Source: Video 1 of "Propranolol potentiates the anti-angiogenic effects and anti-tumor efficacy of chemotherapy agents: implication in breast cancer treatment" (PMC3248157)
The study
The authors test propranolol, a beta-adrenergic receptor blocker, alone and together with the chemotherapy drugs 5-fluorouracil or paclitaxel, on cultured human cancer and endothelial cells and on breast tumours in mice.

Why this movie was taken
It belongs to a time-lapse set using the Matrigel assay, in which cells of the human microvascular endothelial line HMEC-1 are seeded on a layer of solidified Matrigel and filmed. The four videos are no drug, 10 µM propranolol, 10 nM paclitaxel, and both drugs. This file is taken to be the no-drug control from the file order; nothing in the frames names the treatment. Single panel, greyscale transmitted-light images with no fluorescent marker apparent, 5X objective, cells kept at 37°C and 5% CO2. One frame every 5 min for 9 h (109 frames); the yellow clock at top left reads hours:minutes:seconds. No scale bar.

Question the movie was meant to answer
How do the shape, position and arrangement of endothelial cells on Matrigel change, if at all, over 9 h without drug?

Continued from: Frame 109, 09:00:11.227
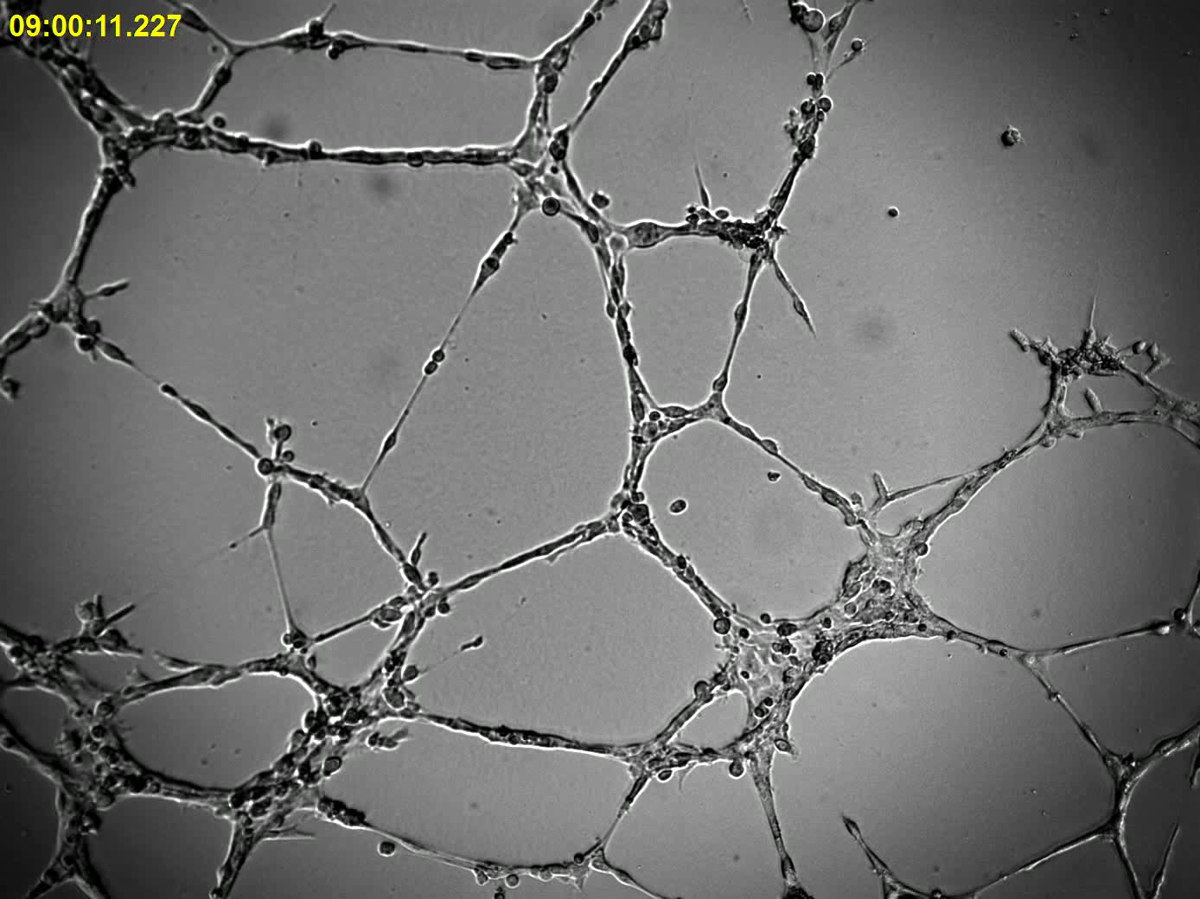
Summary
HMEC-1 cells build a cord network on Matrigel mainly by rearranging themselves. They begin round and scattered at 0:00. Some have ragged fringes by about 0:10, many are star-shaped by 0:25, and short cords of elongated cells form by 0:50. Cords join into the first closed meshes by about 1:25 and a largely continuous network by 2:45. Integrin adhesion, actin-driven protrusion and cell-cell contact probably start this, while actomyosin tension, perhaps passed through the gel, straightens cords and gathers cells into them; none of these is labelled. In other cells on Matrigel, blocking myosin II slows the widening of cell-free holes, and holes merge as the pattern coarsens (PMC6834294).

From about 3:00 the network remodels more than it grows. Parallel strands zip into single cords, whereas thin spans part, retract and sometimes re-form. Small meshes merge into fewer, larger ones, clear by 7:10 and 9:00, and the cell-covered area falls by roughly a third between 2:45 and 9:00. Broken ends shorten and surviving arms straighten, as expected if links carry tension. One tip cell is shed, rejoined, lost and recaptured. A lone cell in the central mesh never joins, but it elongates in the last half hour or so, so it is probably alive.

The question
Shape changes from round to stellate, then mostly to spindle-shaped within cords (0:00 to 0:50). Position changes as cells leave open gel and collect in cords and nodes. Arrangement changes from scattered cells to a closed mesh by 2:45, which then coarsens: compare 2:45, 4:40, 7:10 and 9:00. The network lasts to the end but keeps changing partners.

The movie answers the descriptive question clearly for this field. The companion films fit the file order: the second also keeps one connected mesh, while the third and fourth end fragmented, as would be expected if those two received paclitaxel. That cannot tell this film from the propranolol-only one, and each condition is a single field, so calling this the drug-free pattern still rests on file order. Mechanism, lumen formation and cell viability remain unresolved.

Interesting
First, the bridge left of the far-right cords breaks and re-forms twice. Its lower arm parts at about 5:05, leaving a fine thread, and is solid again by 5:35; it parts again by 6:55, its cell rounds on a stalk, and it re-extends to a new partner by 7:25. Broken spans may leave threads or matrix tracks that guide repair. I am confident of both reconnections and moderately confident of guidance in the first. Labelled laminin, membrane imaging and laser cutting could test it.

Second, round cells within cords become pairs: 6:50 to 7:00, about 8:20, and 8:45 to 8:50, the last aligned along its cord. Two others break into uneven bodies at about 7:20 and 7:55, so some may be blebbing or dying instead. Cells may divide under tension without breaking links. Confidence is moderate for division and low for orientation by tension; H2B-GFP imaging with a death marker, plus laser release or myosin inhibition, could test both.

Third, flat, sheet-like patches grow at the right-hand node while nearby cords condense (6:35 to 9:00). Spreading cells may make junctions a different mechanical state, but wrinkled gel could contribute. Confidence is moderate; membrane and VE-cadherin labels with gel-bead tracking would distinguish these.

